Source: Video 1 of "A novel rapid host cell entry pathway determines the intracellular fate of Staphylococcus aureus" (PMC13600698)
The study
The authors infect cultured human endothelial and epithelial cells with S. aureus and test what host calcium, lysosomes, acid sphingomyelinase and the membrane lipid sphingomyelin do in bacterial uptake and in what follows.

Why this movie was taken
It is part of the live imaging of bacterial entry. Living HuLEC (human microvascular endothelial cells) were incubated for 90 min with BODIPY-FL-C12-sphingomyelin, a green fluorescent sphingomyelin analogue, then washed. S. aureus JE2 making the red fluorescent protein mRFP was added at 50 bacteria per cell, without centrifugation to synchronise contact. Left: green lipid channel alone; right: the same field with bacteria added, apparently shown in magenta (white where it overlaps green). Confocal microscope, 40x oil objective, one image per minute; the printed clock runs from 0 to 171 min. No scale bar is visible in the frames supplied.

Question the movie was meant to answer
Where is the labelled sphingomyelin relative to the bacteria after they are added to the cells, and does this change with time?

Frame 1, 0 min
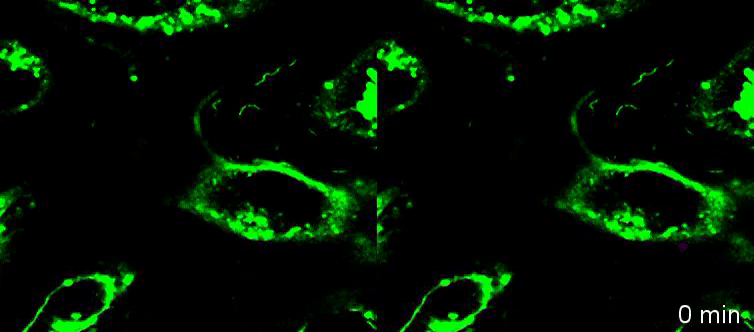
These endothelial cells have taken up BODIPY-sphingomyelin and are still essentially free of bacteria, so this is the baseline before infection. Sphingomyelin normally sits mostly in the outer leaflet of the plasma membrane and cycles inward by endocytosis; acid sphingomyelinase, a lysosomal enzyme, cleaves it to ceramide. In other work on these endothelial cells, S. aureus alpha-toxin raised cytosolic calcium, exposed lysosomal membrane at the surface and released this enzyme [PMC8358437]; the ceramide it makes can promote membrane uptake, so S. aureus might exploit that route. The fluorophore is on the acyl chain, so it stays with ceramide after cleavage: the signal tracks the lipid and its products, not intact sphingomyelin alone.

After 90 min of loading, the central cell carries the lipid along its margin and in crowded puncta beside a dark, unlabelled region, presumably the nucleus. The puncta could be endosomes, lysosomes or Golgi; in a neuronal line a shorter-chain analogue went to recycling endosomes and the Golgi and ER rather than lysosomes [PMC3807659], and no organelle marker is present here. Neighbouring cells show similar puncta, and the fine threads between cells are probably thin membrane processes or tubules.

mRFP shows only one faint spot, possibly a bacterium, just outside the central cell's lower edge, with no lipid gathered around it. Because contact was not synchronised, bacteria should reach cells at different times, and the test is whether labelled membrane surrounds them, and for how long.

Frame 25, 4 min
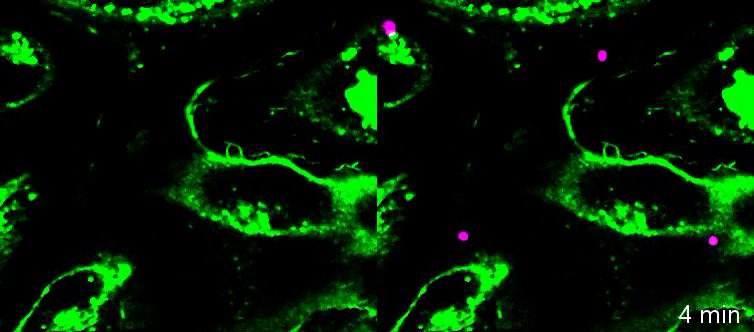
The first bacteria have reached the cell layer and stay put, but labelled membrane has not enclosed any of them. One mRFP-positive bacterium (or small clump) appears by 1 min and three more by 2 min; all then hold nearly the same positions through 4 min. Freely suspended cocci would wander further in a minute, so these are probably stuck to cell surface or substrate. The faint spot at 0 min was gone by 1 min, probably a bacterium drifting through.

The bacterium beside the upper-left cell's puncta gains a small lipid overlap on its cell-facing side from about 2 to 3 min. This could be early membrane contact or a neighbouring vesicle overlapping optically; one-sided signal does not show uptake. The other three, including the one beside the central cell, have no lipid around them.

The central cell's upper margin keeps remodelling, extending thin strands and, at 4 min, a small loop. No bacterium is there, so this is probably ordinary filopodial or ruffling activity, not an entry response.

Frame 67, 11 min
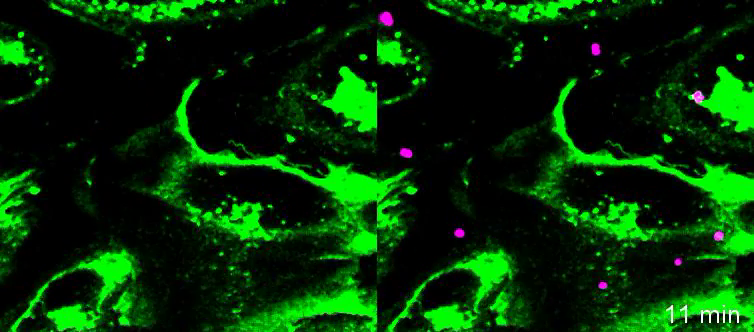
The first strong candidate for a bacterium associated with labelled host membrane has appeared, at the right-hand cell. By 10 min an mRFP-positive cluster of a few cocci sits against that cell's large lipid-rich mass, which is perinuclear and possibly endolysosomal, with lipid signal overlapping it; the overlap persists, patchier, at 11 min. This could be a membrane cup or a bacteria-containing vacuole, but also cocci lying over bright vesicles. Entry itself was not seen, only a faint mRFP trace there at 8 min.

Other bacteria keep arriving: two settle below the central cell by 6 min and one near the left-hand cells by 7 min, all without a lipid rim. The bacterium beside the central cell gains weak lipid overlap from about 8 min, as diffuse label and puncta brighten across the neighbouring area; the field's total lipid signal has more than doubled since 0 min. Thin cell sheets spreading or entering focus probably explain this better than specific recruitment.

The upper-left bacterium lost its one-sided overlap by 6 min, so that was transient contact or coincidence, not progressive uptake.

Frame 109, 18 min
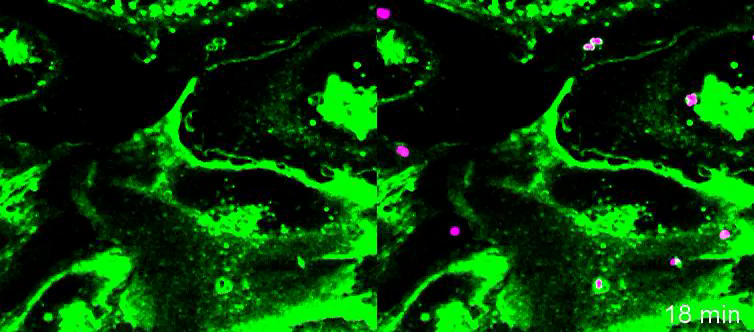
Labelled host membrane now surrounds bacteria at three sites, and wrapping looks abrupt after a variable wait. The bacterium between the upper and right-hand cells is bare through 13 min, gains a lipid strip at 14 and is rimmed by 15; by 18 min the rim follows two adjacent cocci. One below the central cell, in place since about 6 min, becomes rimmed between 15 and 16 min beside a small lipid sheet. Its neighbour has only a one-sided patch at 18 min, possibly an early cup.

In the right-hand cell, lipid outlines the coccal cluster from 12 to 18 min, separately from the endolysosomal mass, weakening the earlier overlying-vesicle explanation.

Plasma membrane probably folds around these cocci, though endosomes or lysosomes could add lipid. One optical plane cannot distinguish open cups from closed vacuoles, or show sphingomyelin cleavage. Bacteria at the left stay bare, arguing against bleed-through or general dye staining.

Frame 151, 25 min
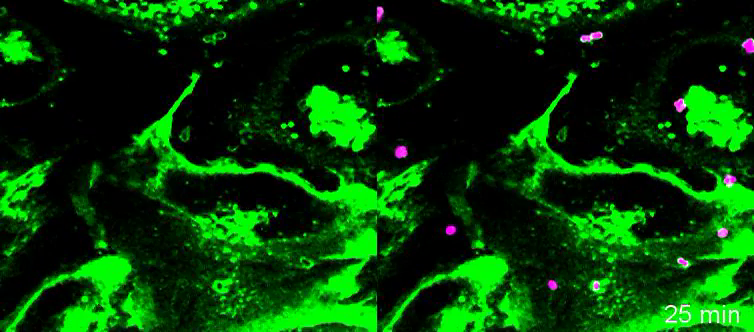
The cells are keeping labelled membrane around the bacteria they have already wrapped, and one more wrapping event ran its course. The neighbour below the central cell went from a one-sided patch at 18 min to loose, many-lobed membrane loops at 19, then to a closer rim by 20 to 22 that persists at 25. That order suggests a ruffle or cup folding around the cocci and tightening, though closure itself cannot be seen.

Rims around the upper pair and the first bacterium below the central cell have now lasted about 10 min, so wrapping is not fleeting contact. The right-hand cluster keeps a patchy outline and shifts together with the endolysosomal mass, consistent with residence inside the cell.

Membrane loops also form and vanish without bacteria near the central cell's margin, so some ruffling is independent of infection. A bacterium seen from 21 min in the lipid-rich cell junction cannot be judged against that bright signal. A new arrival at 24 min and the left-hand bacteria remain bare.

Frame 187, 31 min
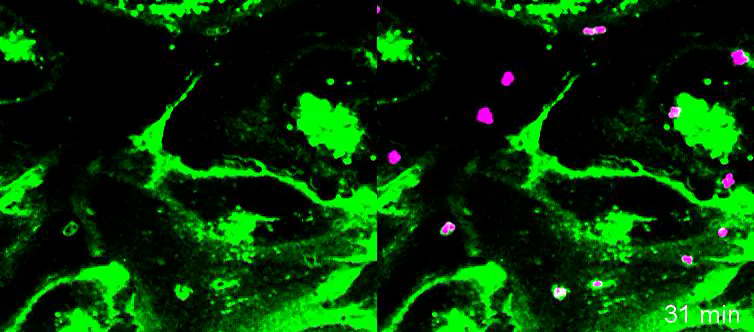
Two more bacteria were wrapped in labelled host membrane, and both fit the pattern of a variable wait followed by quick enclosure. The bacterium just above the lower-left cell, in place since 2 min, is bare through 26 min, carries a small one-sided lipid patch at 27 to 28, is mostly encircled by 30, and by 31 is outlined as two cocci. The 24-min arrival stays bare until 29, has a patch at 30, and by 31 sits in bright, lobed membrane, probably a ruffle or cup still folding. Waits of roughly 25 and 6 min suggest that triggering, not membrane movement, sets the timing; the cause of the delay is not visible. The other left-hand bacterium, there since about 7 min, is still bare. Because mRFP was present before either rim appeared, bleed-through is an even less likely explanation.

Most older rims persist, though the one on the rightmost wrapped bacterium below the central cell is indistinct at 31, perhaps only a focus change. Two clumps that settle at 28 remain bare. Loops forming along the central cell's margin hold no bacteria, again showing infection-independent ruffling.

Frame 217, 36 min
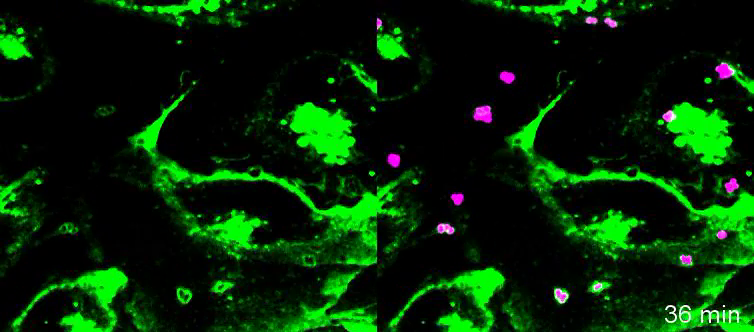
The cells begin wrapping one of the two clumps that settled at 28 min, bare until about 32. A faint lipid arc appears at 33 to 34 min, and by 35 to 36 lobed outlines follow the cocci of its upper half while the lower half stays bare, so this enclosure is only partial. It forms far from any bright perinuclear mass, so most of its lipid probably comes from local plasma membrane, though small unseen vesicles could contribute. The other clump stays bare, so contact time alone does not set the trigger.

The lobed membrane around the 24-min arrival resolves by 33 into a closer rim with a dark interior, as expected if a ruffle or cup folds down onto the cocci. A four-coccus cluster just above the right-hand junction, clear of the junction's bright label, has no convincing rim of its own.

Diffuse label in the thin sheets around and below the central cell drops sharply from 31 to 35 min, and total lipid signal falls by about a quarter; sheets retracting or leaving the focal plane would both do this. The rims within that area survive it, and the rightmost one is clear again from 32. The upper cocci separate and their rim becomes indistinct. A bacterium arriving at 35 is bare.

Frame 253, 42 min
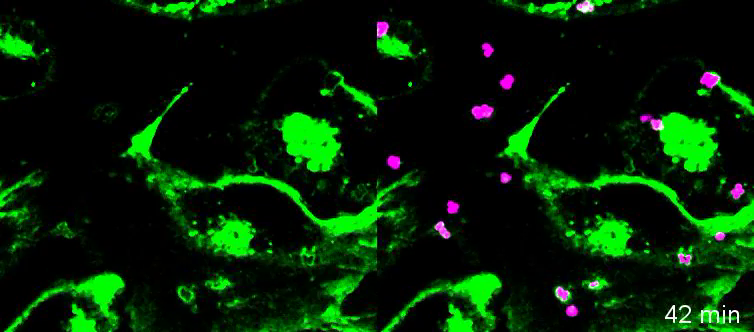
The cells are mostly holding bacteria already wrapped, and the main new change is inward movement. The two separated cocci at the upper cell, whose rim had become indistinct, shift steadily into its labelled margin from about 38 min, rejoin, and by 42 overlap bright lipid. This fits a vacuole moving toward endolysosomes, perhaps by microtubule transport, but overlap alone does not show fusion, and sliding along the surface remains possible.

A larger clump at the tip of a lipid-rich process above the right-hand cell shows mainly one-sided contact until 41; at 42 a thin loop extends around it, perhaps a cup starting. The rightmost rim below the central cell grows clearer and more lobed, following its cocci, while the rim on the 28-min clump persists only faintly.

Bacteria arriving at 37, 41 and 42 min remain bare, as do several long-standing ones. The 37-min arrival lies beside a strongly rimmed bacterium, so wrapping appears local to each contact rather than a general response of the nearby membrane.

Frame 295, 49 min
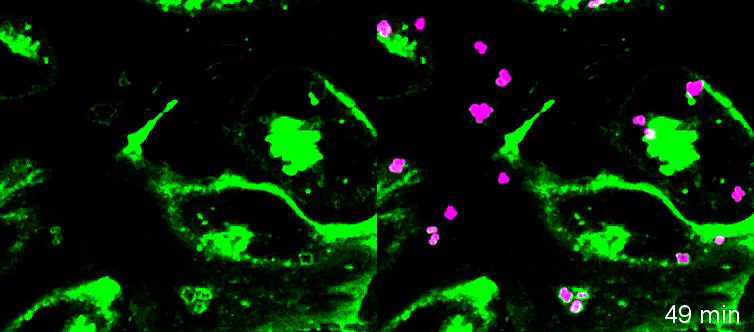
The cells wrapped two more bacteria, each within about one frame. Beside the rimmed pair below the central cell, the 37-min arrival is bare at 42 min and brightly encircled by 43; the left-hand bacterium also gains a complete ring by 43, later a fainter, lobed outline. These intervals again suggest that the wait for a trigger, not membrane folding, sets the timing. The three wrapped groups below the central cell draw together by 49 min until their rims nearly touch, as vacuoles moving in one cell might, though surface movement is possible.

At the right-hand cell, the inner coccus becomes embedded in the edge of the endolysosomal mass by 48 to 49, while its neighbour stays outside. That favours close association, perhaps fusion, but one plane cannot separate fusion from overlap.

The loop on the clump at the process tip fades back to one-sided contact, so the suspected cup did not mature. One long-bare upper clump gains a faint, provisional arc at 48 to 49. The central cell's upper-left process shortens, probably retracting.

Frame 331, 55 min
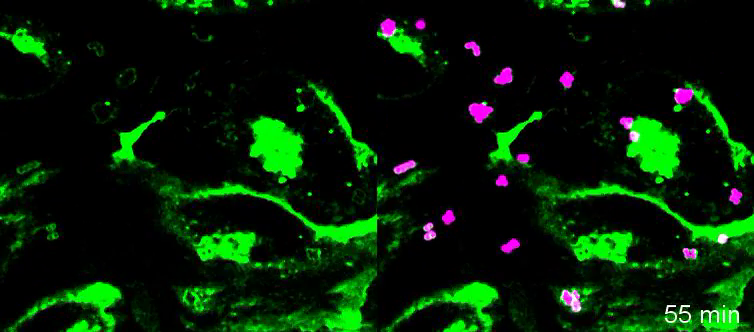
The cells wrap two more long-waiting bacteria in the sparsely labelled upper area. The provisional arc from 48 to 49 min extends into a faint, near-complete outline by 51 that persists in parts, so it was real. The topmost clump gains a partial arc at 52 and a full outline by 53 that persists at 55. With the older 28-min clump, which keeps only patches of lipid, three neighbours now carry faint rims far from any bright perinuclear mass, again pointing to local plasma membrane as the main lipid source. Bacteria arriving at about 50, 52 and 55 min remain bare, and a loop forming nearby at 54 to 55 holds none.

At the left, wrapped cocci realign into a short row by 51 to 52 and their rim elongates with them, as expected for close-fitting membrane. The right-hand cell's lipid mass, its attached cocci and the clump on its right margin have all travelled steadily toward the upper-left cell since about 24 min, by roughly a sixth of the field, while the upper clumps hardly moved. The right-hand cell is therefore probably migrating, carrying its bacteria along.

The central cell's lipid-rich mass resolves into vesicles with dark lumens at 54 to 55, perhaps endolysosomes swelling or just a focus change; no mRFP lies inside them.

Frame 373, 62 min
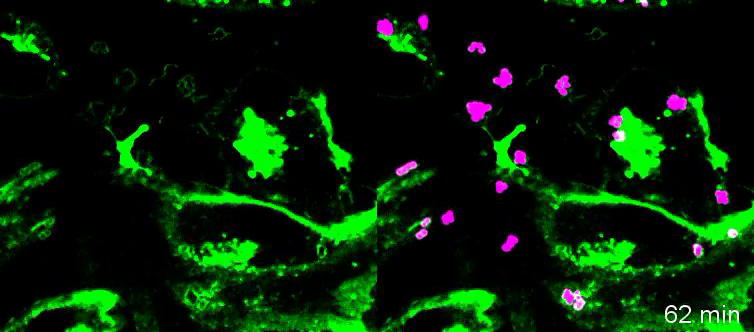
The upper cells wrap another bacterial cluster. The arrival of about 50 min, to the right of the faintly rimmed clumps, has little lipid around it at 55 min, gains lobed membrane by 56, and has looser folds beyond it at 57. By 59 to 62 the membrane follows individual cocci, again consistent with a ruffle or cup settling onto its cargo. An empty loop higher up shows that bacteria are not needed for ruffling.

Contact does not always lead to enclosure. The bacterium at the foot of the branched process gains one-sided lipid from 56 to 58, then loses most of it, although the process still curves beside it at 62.

At the right-hand cell, the outer coccus now shows some lipid overlap on its side facing the lipid mass, while the inner one stays embedded; this strengthens their association without proving fusion. The labelled right margin, the clump at its tip and the cluster below it keep shifting the same way as the mass, as expected if the whole cell moves and this margin is its trailing side. Several long-standing bacteria remain bare.

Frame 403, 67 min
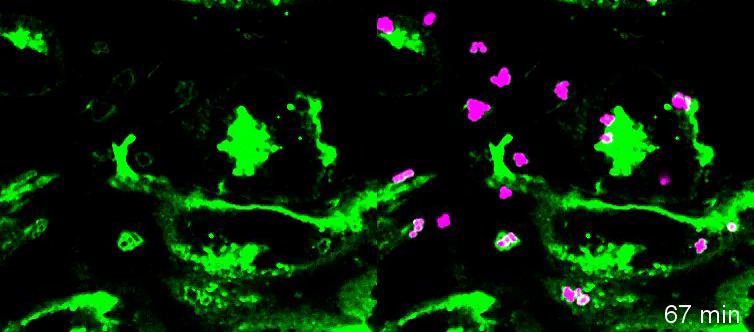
The endothelial cells enclose another bacterial cluster, with the whole sequence visible. The cocci left of the central cell are bare through 63 min, gain a single lipid strand along their upper side at 64, and sit in lobed membrane with a loose tail at 65. By 66 to 67 the tail is gone and bright membrane outlines individual cocci, as expected if a ruffle or cup folded over and settled. No bright perinuclear mass lies nearby, so plasma membrane is again the likelier main source.

The bacterium at the foot of the branched process keeps only a thin, broken rim, and the lipid around it is less than half of what it was at about 60 min, so its earlier contact is receding rather than maturing.

The clump at the tip of the right margin gains one-sided lipid from 64, without closure. The bare cluster below that margin vanishes at 64, through detachment or loss of focus; a faint mRFP spot then appears further inward and brightens, but its identity is uncertain.

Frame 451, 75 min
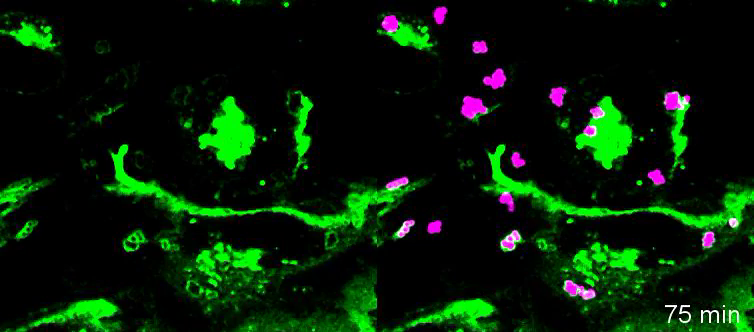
The endothelial cells mostly keep membrane around bacteria they have already wrapped, but that membrane is not fixed. The big upper-left clump's patchy rim is reduced to a strand along one side by 73 to 75 min, and its neighbour's outline also weakens. Over the same minutes the rims on the two left-hand groups grow stronger, so bleaching or a field-wide focus shift cannot be the whole explanation. Membrane reopening, vacuole breakdown (known for S. aureus in other work) or a local focus change could. Both fading clumps have about doubled in area since 30 min, as expected if the bacteria are dividing, so they may also be outgrowing a partial wrap. The topmost clump still has a faint ring.

At the right margin, one-sided lipid extends into a thin loop around the clump by 75 min, consistent with advancing enclosure. The faint mRFP spot resolves into a coccal cluster by 69 min, settling or entering focus. It stays bare; a small vesicle touching it at 73 min is separate by 75, so contact alone did not recruit lasting lipid.

The outer coccus at the right-hand lipid mass gains more lipid overlap, as expected for closer association, without proving fusion. The central cell's mass again separates into vesicles with dark spaces at 75 min, without mRFP inside.

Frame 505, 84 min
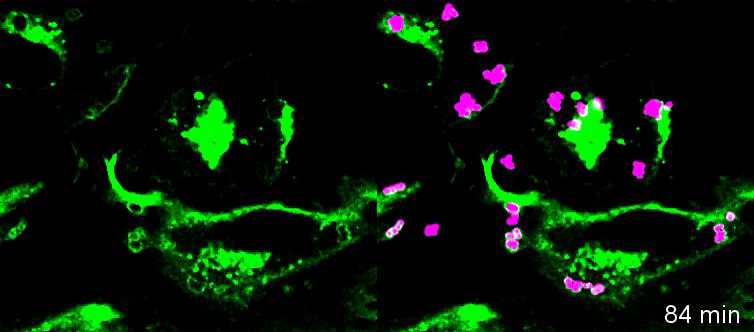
The endothelial cells begin wrapping another waiting cluster, but only in part. Just below the base of the branched process, the cocci are bare through 81 min, gain lipid at their upper end at 82, and by 84 the upper part sits in a membrane ring joined to the labelled margin while the lower part stays bare. This fits a cup advancing from the local plasma membrane.

At the right margin, the thin loop opens back to one-sided contact from about 78 min, so the enclosure suspected at 75 min did not hold. Membrane contact thus appears reversible before closure.

In the upper-left cell, lipid outlines a bacterial clump as a dark space among the puncta by 84, possibly a vacuole or displaced vesicles. A faint mRFP signal brightens at the right-hand endolysosomal mass from 79 min, either moving in or entering focus. A strand lengthening past two upper clumps is probably a cell edge or fold.

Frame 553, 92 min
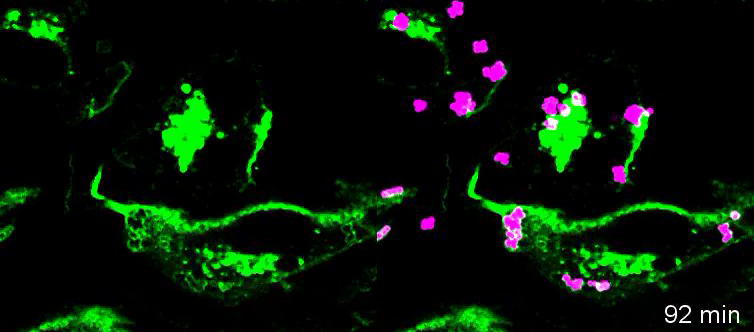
The endothelial cell finishes wrapping the partly enclosed cluster below the process base. Its lower cocci stay bare through 86 min, but from 88 to 90 membrane outlines them too, continuous with the labelled margin. This supports the advancing cup proposed at 84 min: the front paused for several minutes, then covered the rest within two to four. By 92 these cocci and the previously wrapped group below share a honeycomb of rims, while the central cell's labelled area spreads up to them. Whether they occupy one vacuole or several is unclear.

At the right-hand cell, lipid overlaps more of the associated cocci by 92, consistent with deepening association but not proof of fusion. The moving lipid mass has now reached the cluster that was wrapped at 56 to 59 min; that cluster has lost most of its rim and is largely bare beside the mass, so an early wrap need not last until it meets this compartment.

Lipid at the right margin remains one-sided, and its lower tip now reaches another clump without enclosing it. The upper-left bacterium's outline breaks up after 86, so that suspected vacuole remains unconfirmed. A bacterium arriving by 88 is bare.

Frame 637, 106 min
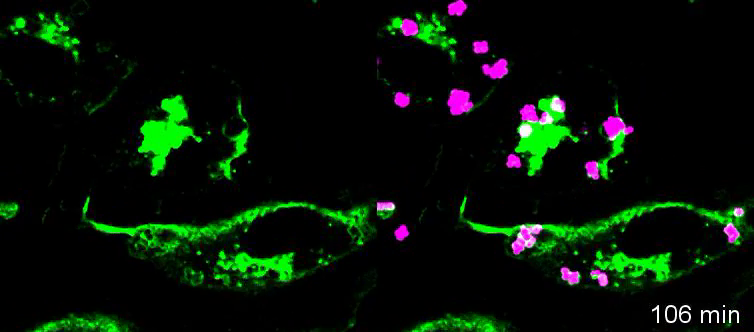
The right-hand endothelial cell brings its lipid mass still closer to bacteria. The lower-left coccus, patchily overlapped at 92 min, becomes covered across its whole profile and rounded by 101 to 106, beyond a thin rim. This could be a vacuole receiving lipid by fusion, but bright vesicles above or below it would look similar. The adjoining outer clump, wrapped at 56 to 59 min, stays largely bare.

The bacterium from the foot of the branched process, bare since about 85, is almost touched by the mass at 106. It hardly moves while the mass does, so the cell is probably advancing over or around it, not collecting it.

At the right margin, a thin loop around the clump returns faintly from about 96 to 104, so the opening noted at 84 min was probably a setback. The lower tip loses contact with its clump around 103, then broadens against it by 106.

Below the process base, cocci shift from a column into a looser group but keep their honeycomb of rims, suggesting the enclosing membrane adapts to its cargo. At the left, wrapped groups leave the field with their cell, one after the other, with strong rims, while the bacterium that arrived there at 35 min has had no lipid rim for 70 min.

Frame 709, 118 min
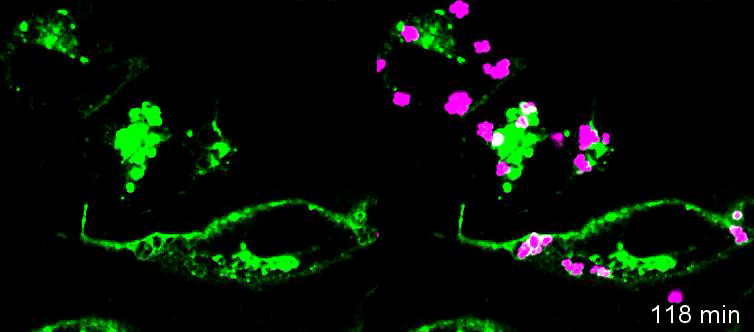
The right-hand endothelial cell remodels its lipid compartments around bacteria, but not every enclosure holds. At the right margin, membrane forms a clear, spacious ring around the clump from 111 to 114 min, tightens at 115 and is broken by 116 to 118, so the loop seen at 106 did not last. An unsealed cup reopening could explain this, as could vacuole rupture or a focus change. The labelled margin shrinks while continuing to move with the cell.

The bacterium from the foot of the branched process touches the lipid mass by about 110 to 112 and gains lipid on that side by 114 to 118, the contact that could precede fusion; from about then it also starts to travel with the mass, suggesting that the cell now holds it. The mass increasingly resolves into rounded vesicles, perhaps swelling or separating. Between the mass and margin, a lipid vesicle overlaps a brightening mRFP object at 108 to 114 but sits beside it by 115 to 116, suggesting contact or optical overlap rather than lasting fusion.

The honeycomb rims below the process base hold. The upper clumps that carried faint rims earlier are now almost bare, so those associations have been lost.

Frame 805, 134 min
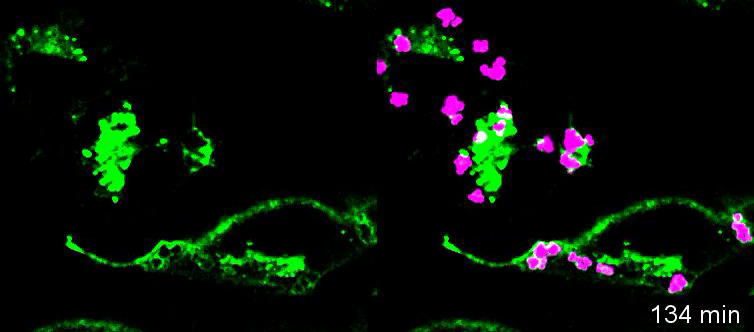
The central endothelial cell still wraps new bacteria after two hours. The cluster below its lower margin, there since about 117 min, is bare through 124, has one-sided lipid at 125, sits in lobed membrane by 126, and from 127 to 128 has a closer rim joined to a cell margin drawn out to meet it. The rim is fainter but present at 134. Plasma membrane from this edge probably supplies the lipid, so the entry response is not exhausted.

At the right-hand cell, the cluster at the lower edge of the lipid mass loses its lipid overlap from about 128 and is clearly separate by 134, though it still moves along with the mass. That contact was therefore docking or optical overlap, not stable fusion. By contrast, the small vesicle between mass and margin caps its bacterium from about 121 to 134, so it is probably attached.

The right-margin clump regains a partial ring around 122 to 131, then loses it again. The upright branch of the central cell's process is gone by 134, probably folded down or retracted. Honeycomb rims below its base persist.

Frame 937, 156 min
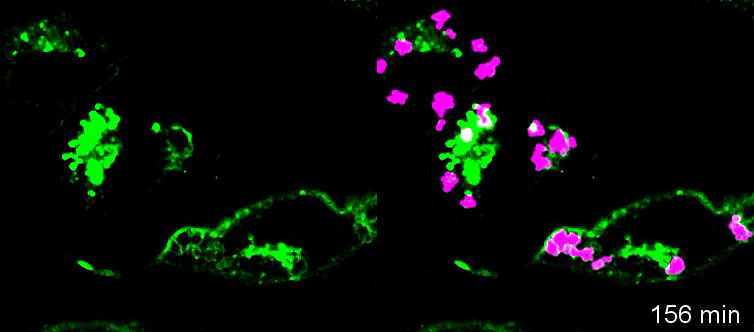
The central endothelial cell takes the cluster it wrapped at 126 min inward, the clearest sign of uptake in this movie. By 137 to 143 min the cell's labelled lower margin runs outside the cocci, which now lie against the perinuclear lipid-rich mass; by 156 they have moved further in and their rim is bright on the side facing it. Lying inside the labelled outline, still rimmed, fits a vacuole delivered to this compartment, though one plane cannot exclude cocci above or below the cell body, or show fusion.

The same cell pulls in its left edge around older cargo. Its long process thins from about 145 min, and by 152 to 156 only a short labelled piece remains, separated from a margin drawn back to the honeycomb of rims. The strung-out cocci bunch against the honeycomb, whose rims persist.

At the right-hand cell, the lipid mass breaks up at its edges into rounded vesicles, while the covered coccus stays filled with lipid signal. A small vesicle touches the cluster below the mass from about 137 min. The outer-left cluster, capped from about 134, loses that cap between 149 and 156. The bacterium between mass and margin keeps its cap. The margin's loop remains incomplete.

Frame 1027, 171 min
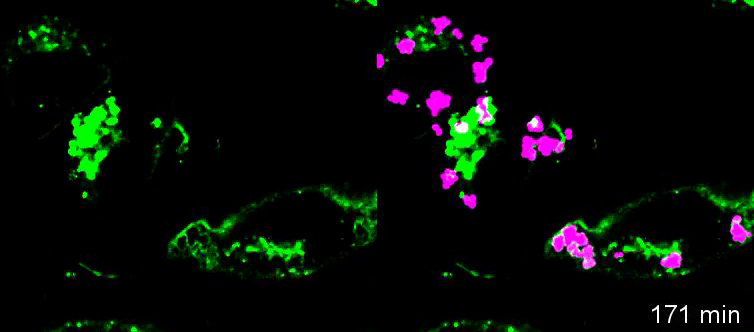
The endothelial cells are now remodelling existing contacts, with no new complete wrapping visible. The cluster that the central cell wrapped at 126 min stays rimmed against its perinuclear lipid mass, inside the labelled outline, and the honeycomb of rims still holds its cocci, which pack closer together, so some enclosure lasts to the end of the movie. A small trailing mRFP object beside the honeycomb separates by 161 min and shifts inward, either carried into the cell or leaving the plane. The central cell's process remnant thins into a thread and dots, consistent with fragmentation after retraction.

Near the right-hand lipid mass, small vesicles touch the two outlying clusters repeatedly. The outer-left cluster regains its cap around 161 to 166 min and mostly loses it by 171; reversible docking or shifts in focus fit better than stable fusion. The bacterium between mass and margin keeps its cap.

At the margin, the loop shrinks to a one-sided strand as its clumps converge, suggesting failed closure, though vacuole rupture remains possible. The upper clumps are almost bare. Several of them had carried faint rims for tens of minutes, so they show loss of lipid association, not simply contact that never led to it.

